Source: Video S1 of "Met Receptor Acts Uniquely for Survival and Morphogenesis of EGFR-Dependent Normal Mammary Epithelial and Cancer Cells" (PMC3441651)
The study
The authors grow mammary epithelial cell lines and mouse mammary tumour cells, block the growth factor receptors EGFR or Met with selective kinase inhibitors, add growth factors, and examine growth, viability, signalling and the shapes the cells form in three-dimensional collagen.

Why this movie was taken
It follows over time the 3D collagen assay under EGFR inhibition. Mouse NMuMG mammary epithelial cells stably expressing EGFP (green, a label for the cells) were grown in collagen gel for 2 days (3 days according to the methods), then treated with the EGFR inhibitor AG1478 at 250 nM. Two fields are shown side by side, each with its own clock and 50 µm scale bar; the panels carry no treatment label, and the caption gives only this one treatment. Imaging was at 100x magnification, one picture every 30 min for 48 h according to the text, but the printed clocks run from 0 to about 122 h; this mismatch is not explained.

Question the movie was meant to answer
How do NMuMG cells in collagen look and behave over time when EGFR is inhibited?

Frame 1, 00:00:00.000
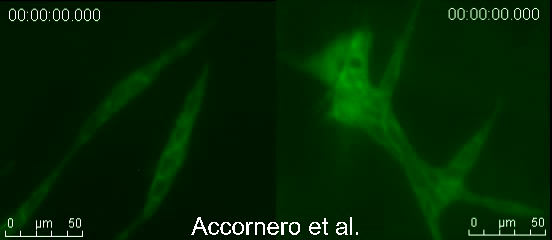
NMuMG cells are mouse mammary epithelial cells that, in a collagen I gel, must pull on and push through a fibrous matrix with integrins and actomyosin. In other mammary cultures, EGFR signalling through ERK and PI3K/Akt supports proliferation, survival and protrusive motility, while cadherin junctions and matrix cues favour cohesive cords, tubes or cysts. AG1478 blocks the EGFR kinase, so the movie asks which shapes and behaviours the cells keep when that input is lost, and whether other inputs, such as Met, can sustain them.

At the start the cells are spread and strongly polarised. In one field, two separate spindles, each over 100 µm long, taper into thin processes, the form of cells stretched along and gripping collagen. The shorter one holds a row of at least three dark ovals about 20 µm apart, probably nuclei, framed by brighter cytoplasm, so it is probably a cord of several cells and not one giant cell; the longer one is probably built the same way. In the other field, cells have joined into a thick cluster linked by a cord to a second node, with pointed extensions reaching into the gel, probably an early branching network. EGFP fills the cytoplasm, so the cluster's brightness mostly reflects cell thickness, and its small dark spot could be a vacuole, a nucleus or a gap between cells. The cells look intact, without rounding or blebbing. This shape reflects their growth before treatment, so any drug effect must be judged from what follows.

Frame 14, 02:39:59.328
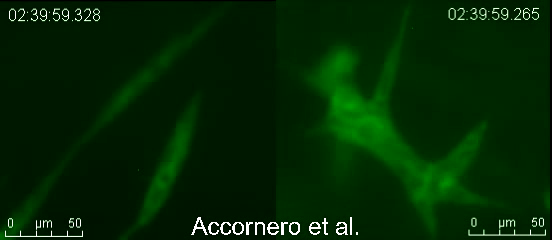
The cells stay motile and joined after the inhibitor is added, and the network reshapes itself within under three hours. In the branching structure, the thick cluster empties at its outer end: this part shrinks until only a narrow waist joins it to the rest, while the cord toward the second node broadens. Cells have probably moved along the cord on their neighbours and the collagen, though actomyosin shortening of the whole structure would look similar. The outer end also blurs, so some of its loss may be cells leaving the focal plane.

At the same time several tips withdraw. The second node's two pointed extensions shorten by roughly 15–25 µm, as does one end of the shorter spindle, as expected if contraction outpaces protrusion. The longer spindle instead slims and its upper end reaches farther, so protrusion is not generally blocked. Without an untreated field, none of this can be assigned to EGFR loss. No cell visibly divides or dies.

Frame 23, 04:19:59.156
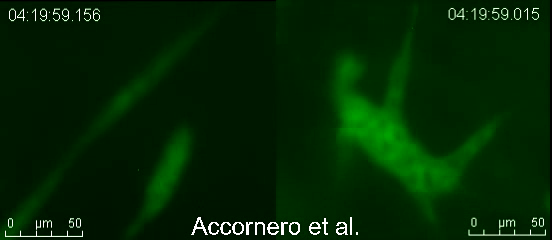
The joined cells gather inward, then spread out along the cord, so cell mass keeps shifting within an intact branch. By 03:40 the cells at the near end of the cord bunch into a rounded, thicker mass as a small side spike is lost; by 04:20 that mass has lengthened toward the second node and the cord is broad and nearly even. This directional sequence strengthens the idea that cells travel along the cord, though contraction could still contribute. A narrow neck still holds the shrunken outer lobe.

Protrusions are selective: the second node loses one pointed extension, while its neighbour regrows by roughly 10–15 µm, so the earlier withdrawal was partly reversible. The shorter spindle pulls its upper tip in by about 20 µm, mostly after 03:40, and ends blunter, probably because adhesions released and actomyosin drew the cytoplasm in. These cells retain protrusive and contractile machinery under AG1478, but the drug's effect cannot be isolated here.

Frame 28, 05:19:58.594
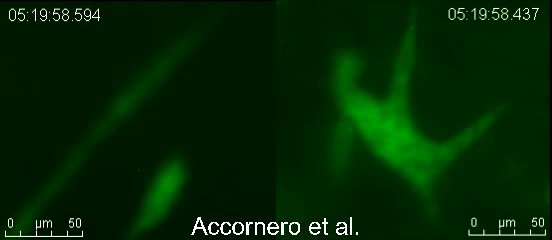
The branching group is tightening between its anchored tips while staying joined. The second node loses its rounded bulge, mostly by 04:40, and tapers into its two processes. The edge between the upward and sideways extensions becomes a smooth concave arc, the form expected when actomyosin and cadherin junctions keep cells under tension between adhesions to collagen. The tips hold or, on the sideways branch, advance slightly, so the cells reshape without general withdrawal. At the near end, the cord's edge draws inward and a faint process into the gel becomes more distinct; a change of focus could contribute.

The shorter spindle's upper tip retreats another 20 µm, mostly by 05:00, and its visible body shortens by about a quarter. Its total EGFP hardly changes while its peak brightens, so its cells are probably packing into a shorter, thicker cord, not losing cytoplasm. Travel of the whole cord toward its other end, outside the field, would look similar while that end is hidden. No division or death is visible.

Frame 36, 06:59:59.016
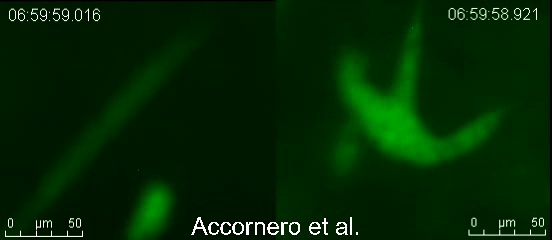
The second node gives up one of its collagen attachments, and its cells settle along the tension line between the remaining anchors. Its downward process persists until 05:40 but is gone by 06:00, leaving a blunt end; over the next hour that end draws in about another 10–15 µm and rounds into a smooth outer curve. A quick loss followed by slow smoothing fits adhesion release, then actomyosin shortening with cadherin junctions holding the cells together. The sideways branch meanwhile thickens along its length while its tip stays put, so cells or cytoplasm from the node are probably flowing into it. The neck to the outer lobe also widens, reversing its earlier narrowing.

The shorter spindle keeps giving way at the same end, by roughly 15 µm, and becomes stouter without losing EGFP, which again fits cells packing together; its other end remains hidden, so movement of the whole cord is not excluded. The longer spindle looks more even and dimmer with shorter visible ends; cytoplasm may have redistributed, but focus drift would look similar. No division or death is evident.

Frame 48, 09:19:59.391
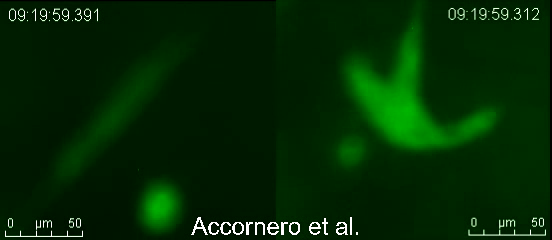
The cells are now mostly drawing in: both ends of the spindles lose reach, and the shorter one rounds up completely. Its previously hidden end enters view, and its tapered body becomes oval by about 07:40 and nearly round by 08:40, then stays round. Because this end drew in as well, the cord has collapsed on itself and has not simply migrated. Its cells keep their EGFP as they gather into a ball a little under 30 µm across, as expected if collagen adhesions let go while cadherin contacts and cortical actomyosin tension hold. A smooth intact outline gives no sign of death.

The longer spindle's lower end retreats by roughly 30 µm and thickens, leaving a faint trailing process.

In the branching group, the faint process beside the near end becomes a rounded body separated by a gap, probably a cell or small cluster that has detached, though an out-of-focus link could remain. The rest compacts toward the junction with the upward branch: the outer curve draws in by about 10 µm, and the sideways tip blunts after 09:00. In the companion Video S2, untreated cords stay extended and branched while AG1478-treated ones begin to shorten and round up early in the series, so EGFR loss probably contributes.

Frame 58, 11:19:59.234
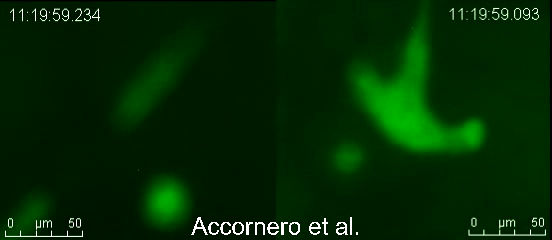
The longer spindle separates into two EGFP-positive bodies, so contacts along this cord of cells have given way. It pinches in by 09:40 and has a gap of about 20 µm by 10:00. The small body then elongates and moves roughly 25 µm outward, while the larger one shifts 10–15 µm the opposite way. Opposed traction along shared collagen could have broken a weak cadherin contact; division is less likely, since no rounding came first and the bodies are unequal. Their continued movement shows that motility persists under AG1478.

In the branching group, the sideways branch loses about 15 µm of reach and swings outward. Its tip rounds into a thick knob on a dimmer neck, as expected when an adhesion releases and cortical tension gathers the cytoplasm, while the upward anchor holds. The nearby small body stays separate, supporting detachment.

The round cluster, once the shorter spindle, stays smooth and holds its EGFP for over 2.5 h, so its cells remain cohesive.

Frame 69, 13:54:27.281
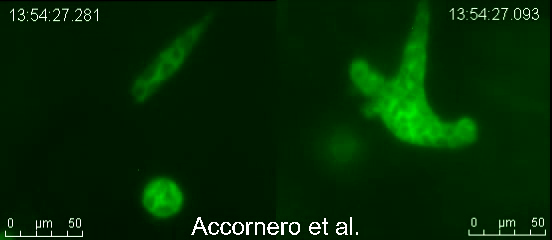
The EGFP-positive bodies are clearly multicellular cords and clusters. A sharper focus at 13:54 reveals several dark compartments framed by brighter cytoplasm in the spindle, the round body and the branch. The compartments could be nuclei, vacuoles or cell interiors, so cells cannot be counted. The round body, about 26 µm across, holds several of them. Its compact form fits cadherin-based cohesion and cortical tension outcompeting collagen attachments.

In the branching group, the outer lobe becomes set off by a neck. Beside it a small bump, clear by 12:59, becomes an irregular projection by 13:54, probably cells protruding into collagen or loosening from the edge; the sharper focus exaggerates its detail. The body lost from the longer spindle keeps moving outward until it leaves view, so motility continues. No fragmentation or cell death is evident.

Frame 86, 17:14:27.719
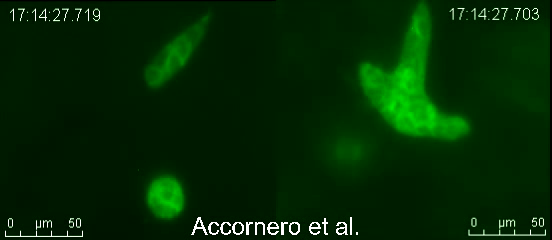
The cell groups keep compacting without breaking apart, and the branching group takes its loose edge back in. The irregular projection beside the outer lobe persists until about 15:54, then merges with the edge. By 17:14 the neck has filled and a smooth contour runs from lobe to core. This weakens the idea that those cells were detaching; cadherin adhesion and cortical tension probably drew them back, although some could have moved out of focus. The group's lower edge rises by about 7 µm, and the sideways branch loses its upturned knob and a few micrometres of reach. The upward branch's tapered end, previously beyond the field, now lies at its border, so that anchor may be starting to yield.

The spindle shortens from one end only: its lower end retreats about 13 µm and becomes blunter while its fine tip holds, as expected if adhesions release at one pole. The round cluster becomes slightly oval but stays smooth. No fragmentation suggests death. Untreated groups in Video S2 stay branched, which suggests that this compaction depends on the drug.

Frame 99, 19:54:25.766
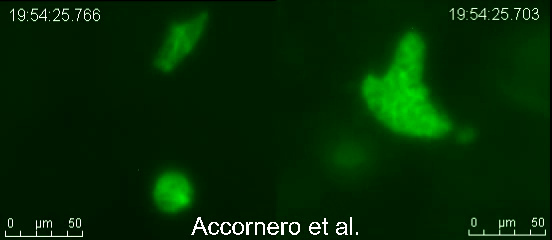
The branching group gives up its long-held upward anchor and gathers into one blunt mass. The branch's pointed end draws in by about 18 µm, a little at a time, and rounds off, confirming that this attachment was yielding. The outer lobe also shortens toward the core. Adhesion release followed by actomyosin shortening, with junctions keeping the cells joined, would explain both.

One small piece does not follow. The lower arm tapers by 17:54, pinches to a bud by 18:54, and by 19:54 leaves a dim body roughly 10 µm wide beyond a narrow gap. This body stays near the arm's former tip while the main mass recedes, so it is probably a cell or fragment still gripping collagen, though an out-of-focus link could remain.

The spindle's lower end retreats another 12 µm or so while its fine tip holds, and its flank develops a shoulder, perhaps displaced cells. The round cluster gains a bright edge spot by 19:14, perhaps a thicker or rounding cell; this alone shows neither mitosis nor death.

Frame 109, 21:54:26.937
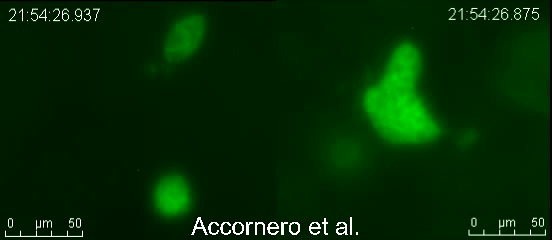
The spindle gives up its remaining elongated form and becomes a compact oval, leaving material behind as it contracts. A small bud appears at its lower end by 20:14. By 21:14 the body has drawn away from the bud, and by 21:54 only dim specks remain roughly 10 µm beyond it. The fine opposite tip, which had held for hours, is now rounded too. Some adhesions at that end probably outlasted the group's hold on the cells or membrane attached there, so actomyosin tension tore off adherent fragments. Shed apoptotic bodies could look similar, but the main body stays smooth and intact.

The branching group does the same more slowly: its lower arm thickens and retreats about 7 µm, mostly after 21:14, while the dim detached body stays put. The widening gap strengthens the view that this body has separated and still grips collagen. It also dims by about a third, so it may be leaking EGFP or drifting out of focus. The jagged inner flank becomes a smooth arc, as junction-linked contraction would produce.

The round cluster's bright spot fades without visible cleavage, though softer focus contributes.

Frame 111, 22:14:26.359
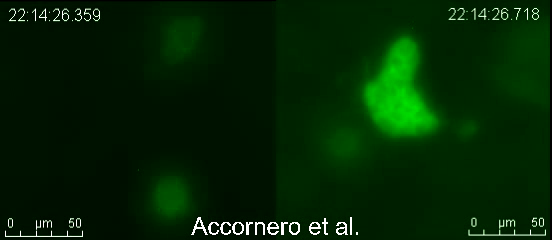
The cell groups hold their compact forms over these 20 minutes, with no clear new behaviour. The branching group, the detached body and a blurred neighbouring cell mass all move about 5 µm in the same direction, so the gel or stage probably shifted and this is not collective migration. Relative to these neighbours, the group keeps its blunt lobe, side bulge and tapered arm. Any further shortening or widening of the gap to the detached body is only a few micrometres, too little to call. The persistent outline suggests that cadherin junctions and cortical tension still hold the cells together.

In the other field, the former spindle and the round cluster dim and blur together while keeping their positions and approximate outlines. A shared change in focus or illumination explains this better than simultaneous EGFP leakage from dying cells. The specks left by the spindle can no longer be seen, so their fate is unknown. Neither division nor fragmentation is evident.

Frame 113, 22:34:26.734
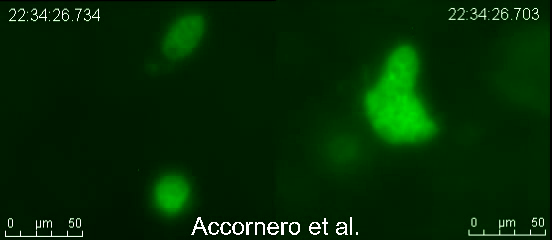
The compact groups are intact, and the return of focus in one field settles the earlier dimming. The former spindle and the round cluster regain their EGFP signal and smooth outlines, so their cells had kept their cytoplasm and had not leaked it through failing membranes. The specks left by the spindle also reappear, still roughly 10 µm beyond its lower end. Their persistence supports adherent fragments held in the collagen, though debris from dying cells could lodge there too.

The branching group and its blurred neighbour shift back together by about 4 µm, again more likely gel or stage movement than migration. The group keeps its blunt lobe, side bulge and short arm, as expected if junctions and cortical tension are balanced. The small detached body, however, nearly vanishes while the main mass stays bright. It may have left the focal plane, as the group's softer texture suggests, or lysed and lost its EGFP; one frame cannot distinguish these, so its survival is now uncertain.

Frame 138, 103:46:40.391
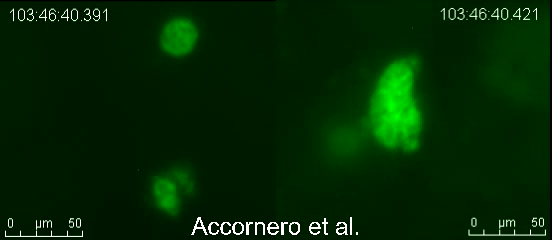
The round cluster loses its cohesion and breaks up, probably through cell death. It is still smooth at 100:26, sprouts knobs by 101:06, turns ragged and dim by 103:06, and by 103:46 is a smaller main body beside a fainter, lobed one. Apoptotic blebbing and EGFP loss would produce this sequence. Cells crawling out into collagen is less likely given the dimming, but still possible; the neighbouring group stays sharp, so a field-wide focus change is not the cause.

That neighbour, the former spindle, slowly rounds from an oval to a compact ball about 25 µm wide and keeps its EGFP, with cohesion and cortical tension intact. The branching group withdraws its lower arm and fills its waist, becoming one smooth-backed crescent, with small protrusions or loosening cells at both ends. Its detached body stays faint when focus sharpens at 23:26 and then vanishes, so it more probably lysed than left focus.

The printed clock goes from 23:46 to 100:06 in one step, yet shapes barely differ. The first digit is probably a day count run into the hours: read as one day and 00:06, the step is the usual 20 min, and 103:46 is about 27.8 h.

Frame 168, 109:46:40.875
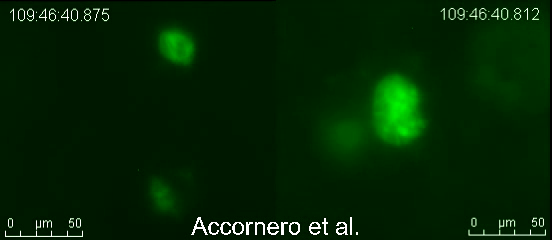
The branching group finishes collapsing into one compact oval while the broken-up cluster wastes away. The group shortens from roughly 62 to 47 µm at nearly constant width, and its concave flank bulges outward by 105:46, as junction-linked cortical contraction would produce. Contraction alone is not enough, because the group also loses about a fifth of its total EGFP while the former spindle keeps its own, so bleaching is an unlikely cause and some cells have probably been lost. Its two end protrusions are not simply pulled in: the upper one is faint by 104:46, and the lower one dims in place before disappearing by about 107:26, so edge cells may have died or left focus. By 109:46 a small new projection breaks the flank.

The cluster's fragments stay roughly where they were as they shrink and lose EGFP, the smaller one almost vanishing by 108:46. Fading in place strengthens the cell-death reading over crawling out, though caspase activity was not measured.

The former spindle stays round until about 107:46, shifts some 6 µm toward these remnants, then turns smaller and angular at one end. This could be early loss of cohesion or renewed protrusion.

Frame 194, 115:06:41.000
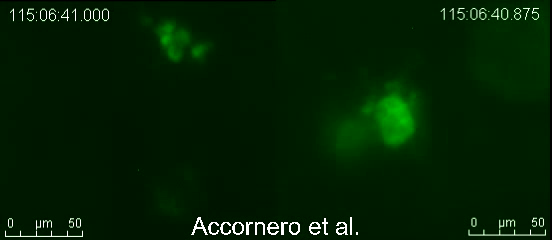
The former spindle now breaks up, probably by apoptosis, repeating the round cluster's earlier sequence of compaction and then fragmentation, while the branching group crumbles at its edges. The former spindle stays a compact ball until 113:26, so its angular end at 109:46 was not the start of steady disintegration. By 113:46 it is abruptly knobbly, and by 115:06 it is a loose group of rounded bodies, mostly about 10 µm wide. Caspase-driven actomyosin blebbing and junction loss would produce this; in fibroblasts, caspase-cleaved ROCK1 drives such contraction and blebbing (PMC8087448). Cells scattering into collagen should instead spread and elongate; one outer piece keeps a short point, but the rest do not.

The branching group first shrinks smoothly and loses its flank projection by 112:26. Its edge then turns lumpy by 113:06 and sheds dim pieces by 114:06, leaving a core about 35 µm long. The lower piece disappears within the next hour, probably through lysis, though it could have left focus. The group has lost roughly two fifths of its EGFP over this interval, so cells are going and not only packing tighter, but the core stays bright and smooth and may still be intact.

The older remnants are almost gone by 110:26. Lost survival signalling or matrix attachment could underlie these deaths.

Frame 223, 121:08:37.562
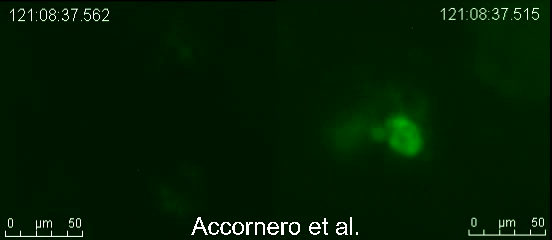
The two collapsing groups now differ: the former spindle's remains disappear, while the branching group keeps a cohesive, apparently living core. The spindle's rounded bodies hold their EGFP until about 117:48, then drop out piecemeal. Few are left at 118:28, one at 119:08, and by 121:08 only haze remains. Late membrane rupture of apoptotic bodies would release the EGFP like this, though some bodies could have left focus.

The core instead extends a pointed end by 116:06, keeps it through 118:28, then draws it in and rounds up to about 27 µm long. It shifts roughly 10 µm from the cap of material above it, which detaches by 118:28 and then fades. A small side knob also pinches off. Protrusion followed by retraction suggests working actomyosin.

Continued shedding probably means edge cells are dying, but the core's survival remains unproven.

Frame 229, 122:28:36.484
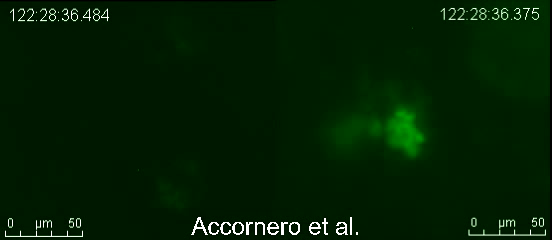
The last cohesive core now seems to enter the same breakdown as the others, so its apparent survival was probably only a delay. The core is a smooth oval through 121:28, turns angular and uneven by 121:48, bulges at its edge by 122:08, and by 122:28 carries several rounded knobs about 5 µm wide. Caspase-driven actomyosin blebbing and loosening junctions would produce this within an hour, and it matches how the former spindle turned knobbly before fragmenting. Renewed protrusion is less likely, since the knobs are short and blunt where the earlier extension was a single point.

The core keeps its EGFP, so its membranes are probably still largely intact, an early stage of death if that is what this is. The detached side knob persists across a clearer gap, and the other field shows only haze from its lost groups.

Over the movie, cells under AG1478 withdraw, compact and then fragment one group at a time. Untreated NMuMG networks in Video S2 keep growing instead, so the drug is the probable cause. Apoptosis stays an inference, as no death marker was imaged.

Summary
NMuMG groups keep elongated forms in collagen by balancing matrix adhesion and protrusion against actomyosin tension, with cadherin junctions probably holding the cells together. At 00:00 they form long multicellular cords and a branched network, intact and polarised. By 07:00 the shorter spindle has lost its upper reach and the branch an anchor, although some tips still advance. The shorter spindle rounds into a cluster by about 08:40 without losing EGFP, and the longer one splits near 10:00. By 19:54 the branching group has yielded its upward anchor and is one blunt mass; by about 22:00 the remaining spindle is a compact oval.

The printed clock then passes from 23:46 to 100:06. The leading 1 is probably a day count, so this is an ordinary 20 min step and the movie lasts about 46.5 h, close to the stated 48 h. The round cluster breaks up from 101:06 (about 25 h), the former spindle from 113:46 (about 38 h), and the branching core turns knobbly by 122:28. The branching group loses about three quarters of its EGFP from 19:54 to the end. For much of that time the former spindle keeps its own, so bleaching is an unlikely cause. Blebbing, shrinkage and EGFP loss suggest apoptosis.

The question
NMuMG cells given AG1478 first lose elongated, branched form (00:00 to 19:54), persist as compact, cohesive groups, then fragment and lose EGFP (from 101:06 on). No clear division is seen, though cells cannot be counted. Both fields follow this course, so the description is clear for these few groups.

This movie has no untreated field, but the companion Video S2 does. There the untreated network stays branched and its EGFP-covered area grows more than threefold. The AG1478 field compacts, sheds rounded bodies and ends below half its starting area. Cells given AG1478 plus HGF grow about as much as untreated ones. So imaging, medium or gel changes alone are unlikely to explain the collapse, EGFR input is probably needed for shape and survival here, and Met signalling can probably replace it. HGF likewise bypasses ErbB inhibition in medulloblastoma lines (PMC4619778). Each condition is one field and no death marker was imaged, so apoptosis and the pathway remain inferences.

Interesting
1. Shape loss precedes breakup. The round cluster stays smooth from 08:40 to at least 100:26, roughly 16 h with the clock read as days. Lost adhesion or tension balance might predispose cells to die, or both could follow independently from lost signalling. The order is fairly sure, causation is not. Test: image a caspase-3 reporter with AG1478, with and without a ROCK inhibitor or caspase inhibitor.

2. Groups break up one at a time, and the largest lasts longest, shedding edge material first. Cell contacts or size might buffer survival; in Video S2 a long thick cord is also among the last to fragment under AG1478, but this is still a weak guess. Test: track many groups of known size, with E-cadherin blocked or intact.

3. Retracting groups leave pieces behind, as in the spindle's specks at 21:54 and the branch's detached body at 19:54, which dims over two hours and then vanishes. Adhesions may outlast the tissue's pull, though early death is possible. Moderately sure for the specks. Test: image labelled paxillin, collagen fibres and annexin V together.

